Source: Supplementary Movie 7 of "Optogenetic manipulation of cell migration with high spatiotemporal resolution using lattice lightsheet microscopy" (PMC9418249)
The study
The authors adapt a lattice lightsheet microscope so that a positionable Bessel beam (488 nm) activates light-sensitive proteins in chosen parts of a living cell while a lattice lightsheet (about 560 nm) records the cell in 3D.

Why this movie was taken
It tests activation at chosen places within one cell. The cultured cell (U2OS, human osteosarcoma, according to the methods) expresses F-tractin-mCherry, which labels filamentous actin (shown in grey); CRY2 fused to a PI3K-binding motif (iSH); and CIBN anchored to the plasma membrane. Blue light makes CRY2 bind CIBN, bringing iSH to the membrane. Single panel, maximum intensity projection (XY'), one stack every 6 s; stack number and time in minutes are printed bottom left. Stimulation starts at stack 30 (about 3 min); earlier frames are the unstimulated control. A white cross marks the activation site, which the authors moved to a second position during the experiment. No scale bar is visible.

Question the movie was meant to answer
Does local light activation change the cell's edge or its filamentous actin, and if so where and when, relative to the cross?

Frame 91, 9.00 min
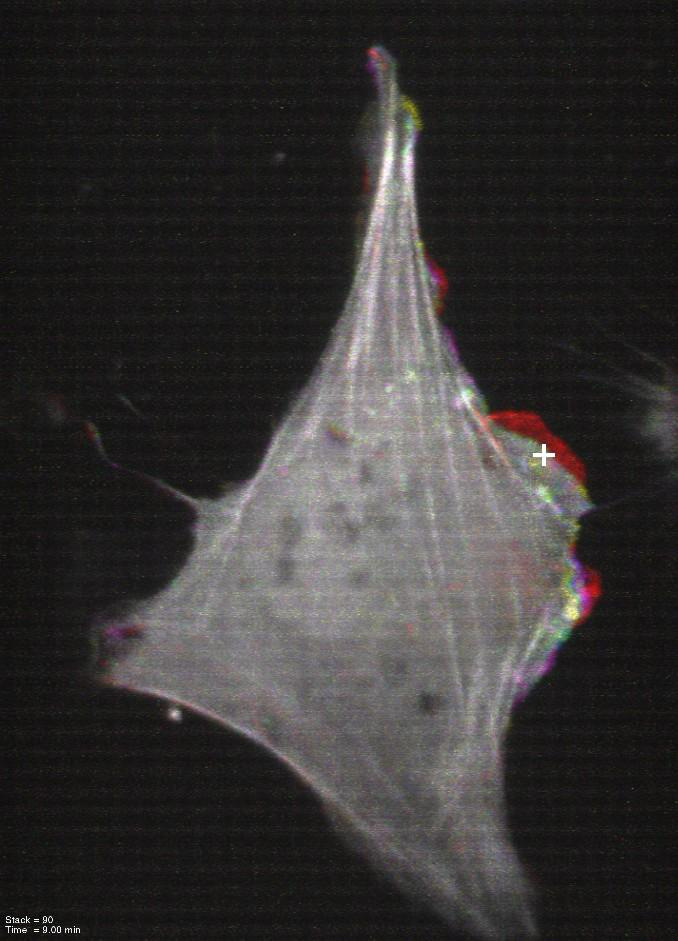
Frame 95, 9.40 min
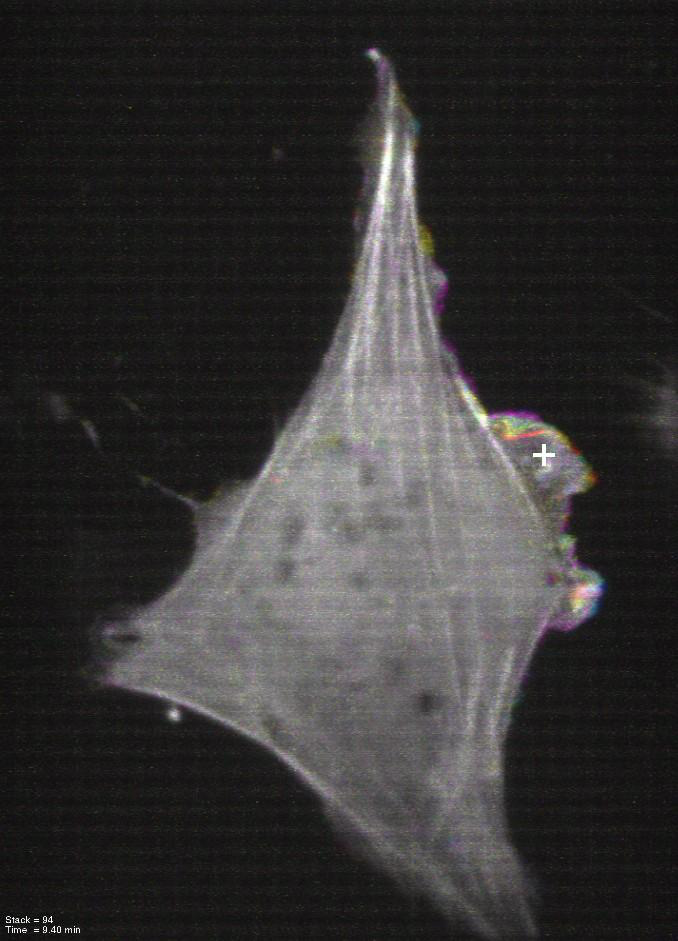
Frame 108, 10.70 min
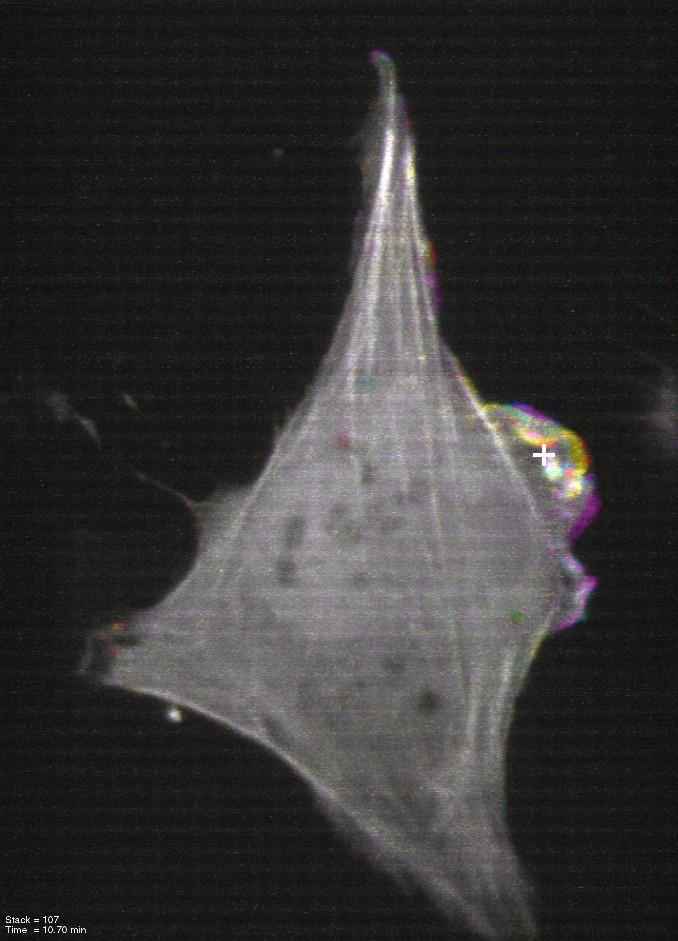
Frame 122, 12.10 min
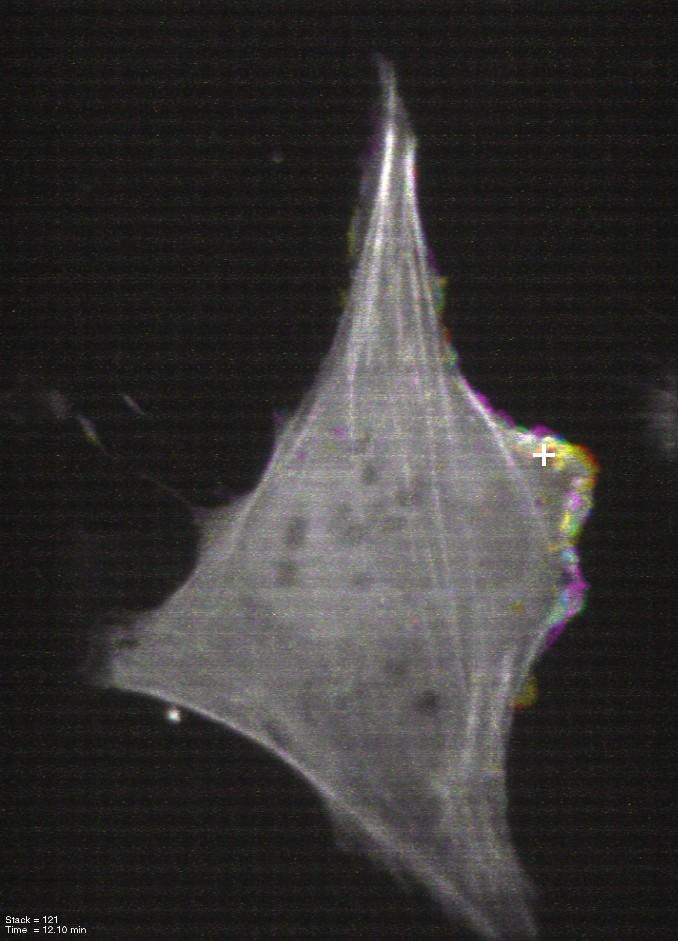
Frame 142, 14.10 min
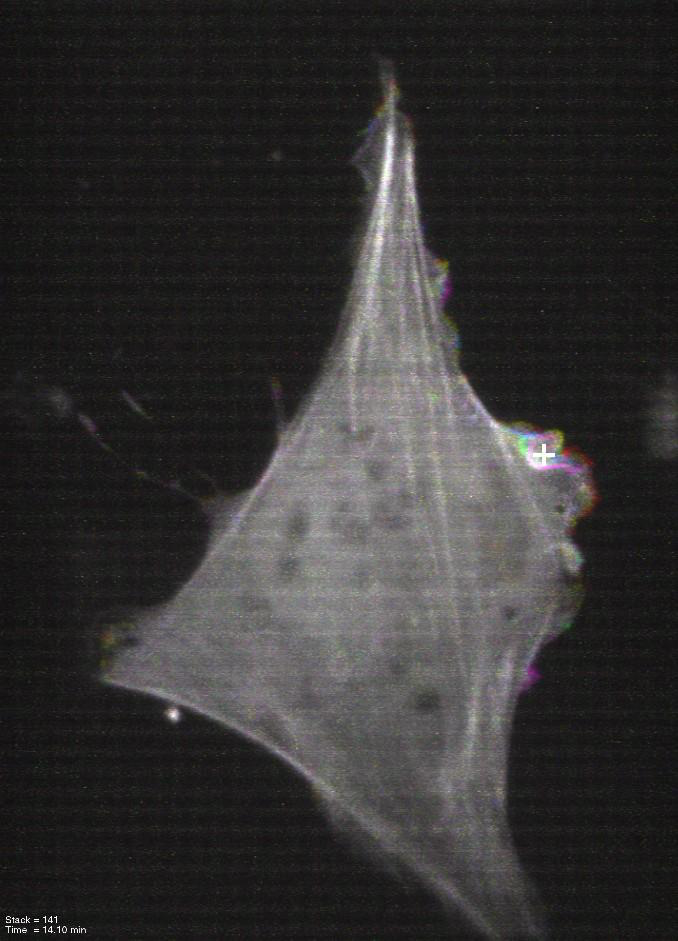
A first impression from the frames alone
The two protrusion sites often take turns, as if competing for a shared resource. Seen: the first-site lobe peaks at about 11.2 min, while the lit sheet is crumpled and shrinking, and again at about 13.0, after the lit edge has drawn back. When the lit sheet is widest (14.8), the first site is only a faint fringe. A partial counterexample is about 10.0 to 10.4, when both extend. Established in other cells: protrusions can compete through membrane tension, or through limited pools of actin, Arp2/3 or Rac regulators. Inference: the fading first site and the lit site may inhibit each other, which a purely local PI3K-to-Rac model does not predict. With so few cycles, chance is possible.

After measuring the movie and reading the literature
Two protrusion sites alternate no more than chance
After the light spot was moved, the newly lit and formerly lit edges of one cell moved oppositely at 4 of 6 turning points, which chance would often give, so the movie does not show that the two sites compete.

Tests first, because they go against the claim. In the one cell filmed, the lit sheet moved opposite to the unlit lobe at 4 of 6 lobe turning points, which circular time shifts match with p = 0.28; opposite-sign steps make up 59%, p = 0.35. The detrended area correlation is -0.41, but with about six effective samples phase-randomised surrogates give p of about 0.2. Rates of growth are uncorrelated (-0.05), and cubic detrending leaves -0.12.

The individual events are real. The lobe at the first site peaks at 10.4, 11.4 and 13.0 min, with a higher value at the start, and is small at the end when the sheet is widest. The sheet peaks at 10.7 and 12.6 min. Two of three interior lobe peaks fall during sheet retraction; the third falls while the sheet is growing. Both also shrink together in four spells and grow together in three.

Some results favour the reader. The sign is negative at each threshold, hand-picked sectors reach -0.76, and one of fifteen tests gives an uncorrected p of 0.025. Against this, the sheet is about as negative with the remote left edge and tip, so nothing marks the old lit site as its rival.

Movie 6 does not decide. Both sites enlarge overall after the switch, but once a smooth trend is removed no coupling of either sign remains. Alternation therefore repeats in 0 of 1 comparable movie. Movie 8 shows a front reversal with another receptor.

A ruffle travelling sideways is a rival at least as good as inhibition. Lobe peaks follow sheet peaks in 2 of 2 cycles, by 0.7 and 0.4 min, and lags grow along the edge from one reference. But the directional test gives p = 0.096, and distant sectors are most negative near zero lag.

Two traps were avoided: the colour channels carry different times, and recording was stopped to move the beam, so growth across stacks 30 and 90 was not timed.

The paper does not discuss alternation. Fig. 4a's short window shows the lobe and upper sheet retreating together. Competition and switching between PI3K spots are published in neutrophil-like cells (PMC10553818), with tension as a candidate inhibitor (PMC4900667).

Seen: bulges at two edges of one cell. Not shown: alternation beyond chance. Untested: any shared resource, tension or Rac link. Deciding needs repeated cells lit at two spots together or alternately, with a tension probe.

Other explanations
1. Ruffle travelling sideways from sheet to old site (about 18%). For: from the -25 degree sector the best lag grows, +18 s at -15, +24 s at +5, +36 s at +15, +54 s at +25 and +35 degrees; lobe peaks follow sheet peaks in 2 of 2 cycles, by 0.7 and 0.4 min. Against: directional index p = 0.096, and 0.17 in the earlier window; from the -45 degree sector there is no such smooth trend; at separations of 60-80 degrees the mean correlation is most negative near zero lag, which looks like alternation. The measure recognised synthetic waves (+/-1) and a standing wave (0).

2. Mutual inhibition by tension or a limited pool (about 10%). For: sign, and precedent in neutrophils. Against: all null tests above, no specificity, no repeat in Movie 6. Needed tests that cannot be run here: tension probe, Rac sensor, simultaneous or alternating two-spot lighting, repeat cells.

3. Projection and boundary effects (about 5%): the sheet folds, brightens and narrows at 10.9-11.3 min. Against: the F-actin sum has the same sign as area.

4. Decay of the old site's activation as CRY2 reverts, explaining only the small lobe at 14.8 (untested; would not give alternation). The paper reports about 30 min for full recovery.

5. Display artefact (<2%): colour offset avoided by using red.

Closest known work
PMC10553818 (opened): nearest. Optogenetic PI3K at two spots in neutrophil-like cells; opposed spots compete, and with spots at +/-45 degrees 48% of cells showed some reversal, explained by local inhibition with global mechanical inhibition. Same: PI3K drive and switching between sites. Differs: motile neutrophils, both spots lit at once, many cells. What is left as new: only the adherent cell line and an unlit former site, and the alternation there is not beyond chance.
PMC4900667 (opened): tension as global inhibitor and simulated competition of two sites; neutrophils.
PMC3914813 (opened): model paper reviewing lateral waves and 1-2 min edge cycles; supports ordinary explanations.
PMC8042924 (opened): light-driven Rac1 ruffles on a lattice lightsheet; no two-site test seen in the passages read.
PMC10150694, PMC13279283, PMC10297213 (not opened, abstract openings only): competing fronts, long-range polarity, ruffling model.

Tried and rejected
Movie 6 as evidence for in-phase growth: linear detrending gave +0.69, but quadratic detrending removed it, so I dropped that claim. An in-phase episode at 9.1-9.3 min across the pause was dropped; the same-direction stacks are those listed from a check. Horizontal-row kymograph: jumps where the thin fibre crosses. Base-normal arcs: uneven bins, replaced by polar edge. Averaging colour channels mixes times. Automatic cross finding picked text pixels; the area measures do not use it. Searches for alternating protrusions in adherent cells gave no direct match.

